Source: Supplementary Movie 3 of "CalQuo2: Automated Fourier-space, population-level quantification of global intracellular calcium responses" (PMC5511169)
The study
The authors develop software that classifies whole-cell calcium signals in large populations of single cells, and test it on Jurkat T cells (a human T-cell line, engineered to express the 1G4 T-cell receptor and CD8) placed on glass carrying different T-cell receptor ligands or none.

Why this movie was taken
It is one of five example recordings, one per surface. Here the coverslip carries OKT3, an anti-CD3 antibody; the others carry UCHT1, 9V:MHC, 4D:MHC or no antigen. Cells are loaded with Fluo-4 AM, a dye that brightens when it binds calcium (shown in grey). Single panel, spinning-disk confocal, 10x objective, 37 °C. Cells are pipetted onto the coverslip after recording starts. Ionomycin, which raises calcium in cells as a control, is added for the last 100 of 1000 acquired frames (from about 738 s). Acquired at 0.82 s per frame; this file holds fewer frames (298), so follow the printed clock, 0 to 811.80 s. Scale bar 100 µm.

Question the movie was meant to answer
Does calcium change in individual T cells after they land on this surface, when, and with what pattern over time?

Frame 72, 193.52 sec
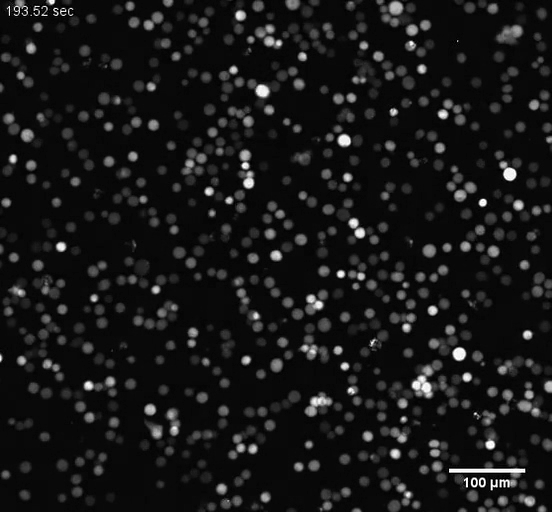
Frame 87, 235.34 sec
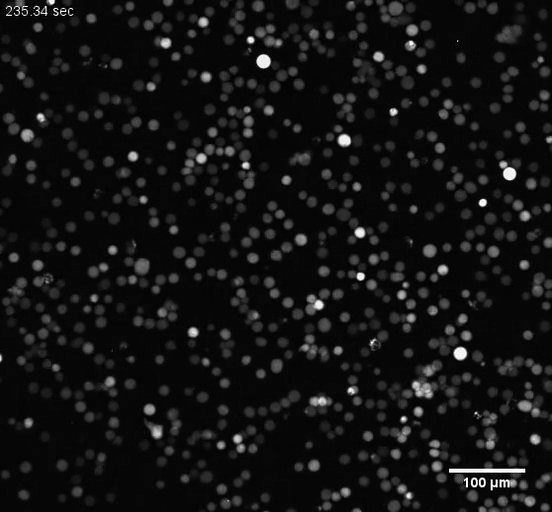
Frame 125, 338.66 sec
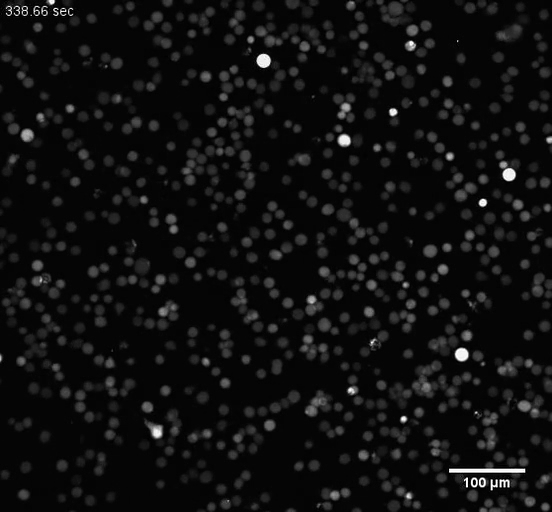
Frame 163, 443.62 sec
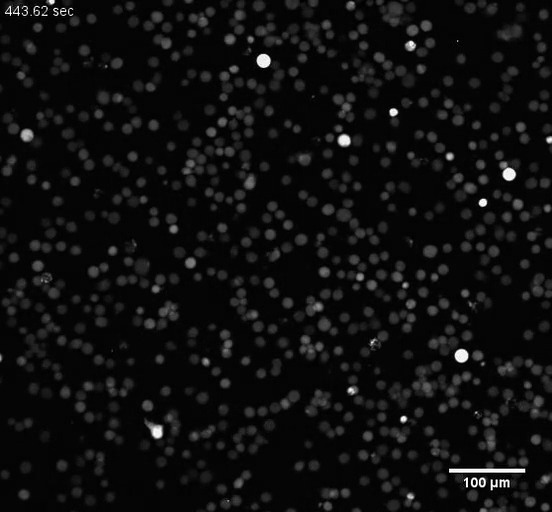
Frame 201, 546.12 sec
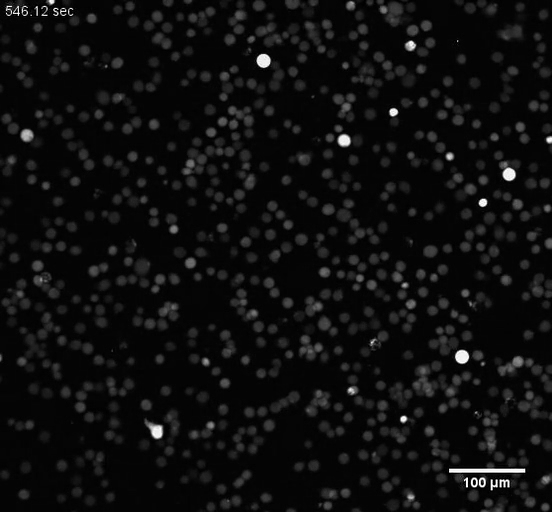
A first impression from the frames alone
A large round cell with a flat calcium signal elongates, becomes dumbbell-shaped and seems to resolve into two bodies: possible division, or a doublet slipping apart. Frames: from about 62 s to 207 s this is one round, larger-than-usual cell with steady intermediate Fluo-4 and no sharp OKT3-phase peak in the sampled frames, while neighbours fire. It is oval by about 230-254 s, elongated by 300-338 s, two-lobed by about 394-415 s, and looks like two smaller bodies by about 460-600 s. Established: mitotic cells round up, and store-operated calcium entry is suppressed in mitosis. Inference: it could be a late-mitotic cell in which OKT3 signalling is damped, dividing during the recording. A stacked doublet sliding apart, or a cell settling beside it, would look similar. None of the notes mention it.

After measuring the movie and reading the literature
One T cell divides during the calcium recording
One unusually large T cell on the antibody-coated glass very probably pinches into two similar cells while being filmed, but its calcium is not flat: it starts high, climbs slowly, peaks and falls by a typical amount for this movie.

No DNA marker exists in this film, so division cannot be proved, and the effect of mitosis on T-cell-receptor signalling cannot be tested from one cell. Within those limits, the shape change is real, division is its best reading, and the muted calcium response is not supported.

The cell is 1 of 25 large isolated round cells in this movie and 1 of 93 across five. It is a single disc of 113-118 px, against a median of 69. It stays round until about 190 s, then lengthens steadily while its waist narrows to under 3 px by about 580 s and essentially closes after 700 s. The final bodies cover 65 and 68 px and both brighten in ionomycin. Area grows 1.19-fold; a sphere splitting in two predicts 1.26.

I tested the doublet rival by overlaying isolated cells from the same movie. Random pairs rarely begin as large and round as this cell (0-1.5% with signals added, up to 10% with masking). Pairs of the largest cells can, but spread to about 200 px when separated; the target reached 137. Against division, the lobes were unequal for a time (ratio up to 1.62), and the end area alone fits two median cells. I put division at about 85%.

One further possible division, in the no-antigen movie, is less certain. Crowded cells could largely not be assessed, so these are not division rates.

The calcium trace is not flat. It starts high, climbs 27% to a broad maximum near 170 s, and falls to less than half by about 300 s. Its peak relative to later signal is at the 45th percentile of 467 cells, and relative to ionomycin it is the median. It peaks later than most (frame 63 against 50) and rises more gradually (8th percentile of jump size), but 33 of 353 early-landing cells, itself included, have that form. Whether mitosis slows the rise is untested.

Loss of store-operated entry in mitosis is established in other cells. This bath had no added calcium, though residual calcium contributes to responses, so it is a poor setting for that test.

All five figures, both supplementary figures and the text read show no dividing cell. Searches found no direct study of T-cell-receptor calcium in mitotic T cells, which does not prove absence. This is best filed as an ordinary division caught on film.

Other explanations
(1) Doublet sliding apart, about 8%. For: the end area (137 px) equals two median cells side by side (simulated 135-143 px at 8-10 px), and lobe sizes vary. Against: such a pair rarely starts round at 108 px or more, and pairs that do start so end near 200 px. Start and end were compared separately, not for the same simulated pair.
(2) Second cell settling beside it, about 1%. Against: no arrival seen, smooth area and centroid.
(3) One cell spreading, polarising, blebbing or dying, about 5%. For: movie 5 cells (425,305) and (455,364) elongate or bleb. Against: neither forms two separated bodies.
(4) Mitotic suppression as cause of the slow calcium rise, about 10%. For: late peak and small jumps. Against: median amplitude and 32 other early-landing cells of the same form, whose cell-cycle stage is unknown.

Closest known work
Nearest opened: PMC7758162 (passages): states that store-operated entry is completely inhibited in mitosis (citing Smyth 2009, Yu 2019) and that calcium signals accompany anaphase and cytokinesis. Same: calcium and mitosis. Differs: IP3-receptor role in spindle orientation, not TCR stimulation.
PMC2198941 (opened, passages): BSC1 volume falls to metaphase and recovers by late cytokinesis. Same: size bookkeeping through division. Differs: adherent cells, 3D outlines.
PMC6910830 (abstract opening only): centrosomal calcium in dividing mammalian cells; not resolvable here.
PMC7665045 (abstract opening only): NMDA-receptor calcium entry becomes transient in mitosis; other receptor and cells.
The primary paper (Smyth 2009) did not come up in searches. Left as new: only a single filmed division with a Fluo-4 trace on anti-CD3 glass.

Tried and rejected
A shape-change detector over five movies recovered the target unprompted but gave 24, 43, 37, 35 and 40 candidates, most of them touching neighbours; most were viewed, not all. Its first version returned nothing. Automatic lobe splitting before about frame 130 is meaningless on a round cell. The movie 5 candidate could not be outlined. No two successive frames are identical. Whole-field signal falls little after frame 120, so bleaching does not explain the early fall. The target's extra late dimming may be geometry or focus; not resolved. My earlier statement that store-operated entry is restricted in every cell is narrowed: the bath had no added calcium, but the authors' EGTA test indicates residual calcium does contribute.

